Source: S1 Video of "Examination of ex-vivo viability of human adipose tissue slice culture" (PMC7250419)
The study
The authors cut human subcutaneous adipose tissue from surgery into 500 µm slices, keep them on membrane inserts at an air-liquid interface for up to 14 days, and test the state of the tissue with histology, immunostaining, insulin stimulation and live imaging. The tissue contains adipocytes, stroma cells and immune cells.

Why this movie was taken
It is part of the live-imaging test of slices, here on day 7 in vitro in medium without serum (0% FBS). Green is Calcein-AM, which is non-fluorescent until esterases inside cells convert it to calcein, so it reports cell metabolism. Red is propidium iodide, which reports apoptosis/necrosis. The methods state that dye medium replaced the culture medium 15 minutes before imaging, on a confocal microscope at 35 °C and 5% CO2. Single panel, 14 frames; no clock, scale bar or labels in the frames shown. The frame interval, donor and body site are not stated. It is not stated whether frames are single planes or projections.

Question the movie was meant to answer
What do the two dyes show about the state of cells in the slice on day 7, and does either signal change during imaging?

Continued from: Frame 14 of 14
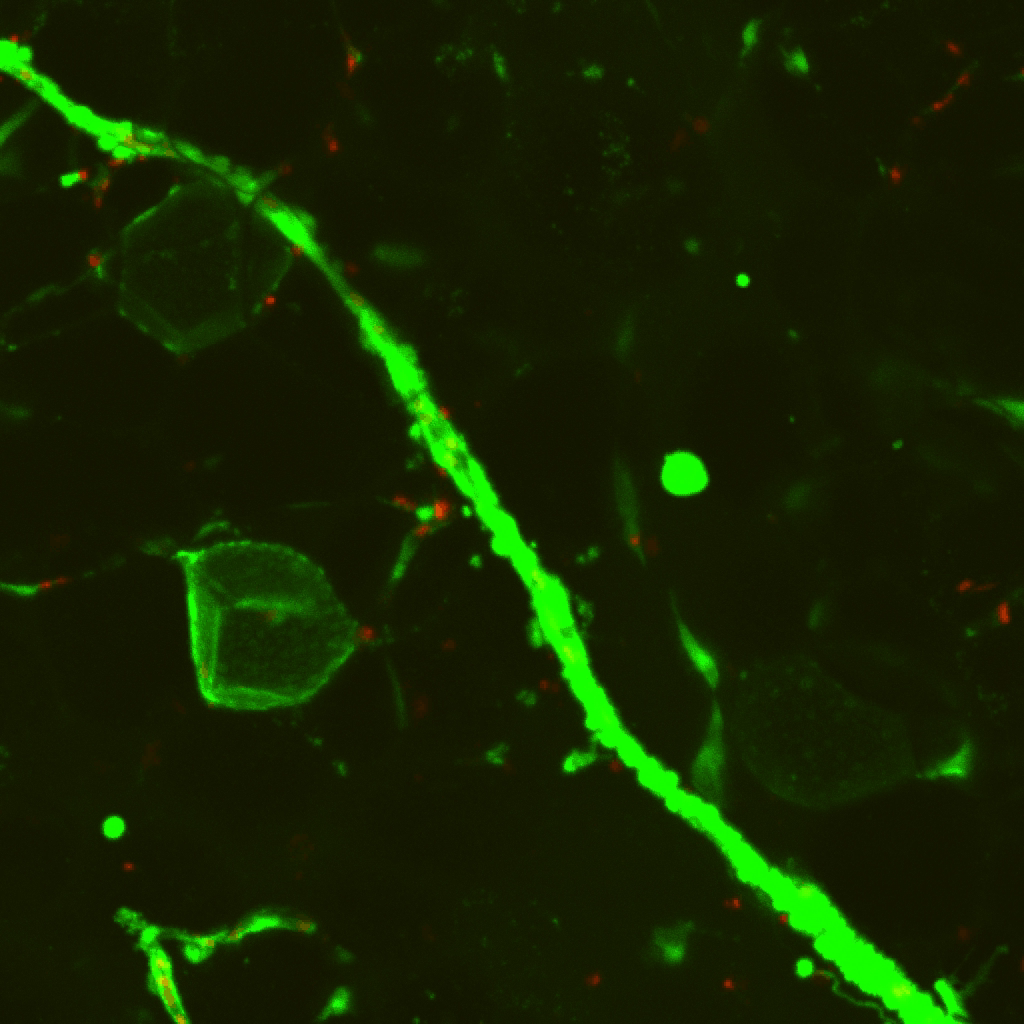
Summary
This slice of human fat keeps living adipocytes, vessel wall and stromal cells on day 7 without serum or blood flow, probably sustained by diffusion. Each adipocyte is a lipid droplet inside a thin film of cytoplasm. Intracellular esterases cleave Calcein-AM and intact membranes hold the calcein, while propidium iodide marks nuclei whose membranes have failed. Times are frame numbers, because the interval is not stated.

In frame 1 an arteriole-like vessel already holds calcein, adipocytes are faint, and dead nuclei are scattered in and around the vessels. By frame 5 the vessel wall, a polyhedral adipocyte and spindle-shaped stromal cells have brightened strongly. The rise then slows but does not stop: from frame 9 to 14 the polyhedral adipocyte gains about 30% more and the spindle cell about 20%. Propidium iodide marks largely the same nuclei throughout. A small cell near the arteriole's wide end shifts its body and forms a bulb-tipped process by frame 7; the bulb frays by frame 11, shrinks through frame 13 and is a short stub in frame 14. A protrusion on the vessel wall lengthens and reshapes from frame 5 to 14.

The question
The movie answers partly. Many cells in the slice are metabolically active with intact membranes, alongside dead ones. Calcein changes during imaging: it rises steeply between frames 1 and 5 and ever more slowly to frame 14. This most likely reports continued dye loading, not recovering viability. Total propidium iodide signal stays within 3% of its starting value; one nucleus on the arteriole's edge goes from barely detectable in frame 1 to clear by frame 5, a possible late membrane failure. Visible deaths therefore mostly preceded imaging, though saturated calcein could hide new ones in the arteriole. In the same study's day-0 movie, adipocyte calcein falls by more than four fifths over four hours and several new nuclei take up propidium iodide, so the dyes can show ongoing death when it occurs; the unknown interval here prevents a comparison of rates. The movie cannot give a viable fraction, since unlabelled adipocytes may be dead, poorly loaded or out of focus. It also cannot separate apoptosis from necrosis, or show a serum effect without a comparison slice.

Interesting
First, two small cells remodel beside the arteriole (frames 5 to 14) while neighbours stay still. They could be macrophages or stromal cells probing their surroundings. I am fairly confident of active remodelling in the cell that withdrew its process, less so for the tethered protrusion, which may be a bleb. CD68 or PDGFRα staining after imaging, plus an actin inhibitor, would test this.

Second, propidium-positive nuclei, some elongated along the vessel axis, lie within a calcein-bright wall with transverse bands (clearest in frame 1). Endothelium may die without flow while smooth muscle survives. This is tentative; CD31 and smooth muscle actin staining with propidium iodide, in z-stacks from day 0 onward, would test it.

Third, adipocytes reach very different calcein loads. By frame 14 two dim ones hold roughly an eighth of the polyhedral adipocyte's facet signal and gain little more, while the bright one is still rising, so later loading is unlikely to close the gap. This could reflect differing metabolism, membrane leakage, depth or cytoplasm thickness. The difference is clear but its cause is not; z-stacks combined with perilipin staining and a mitochondrial potential dye would help.

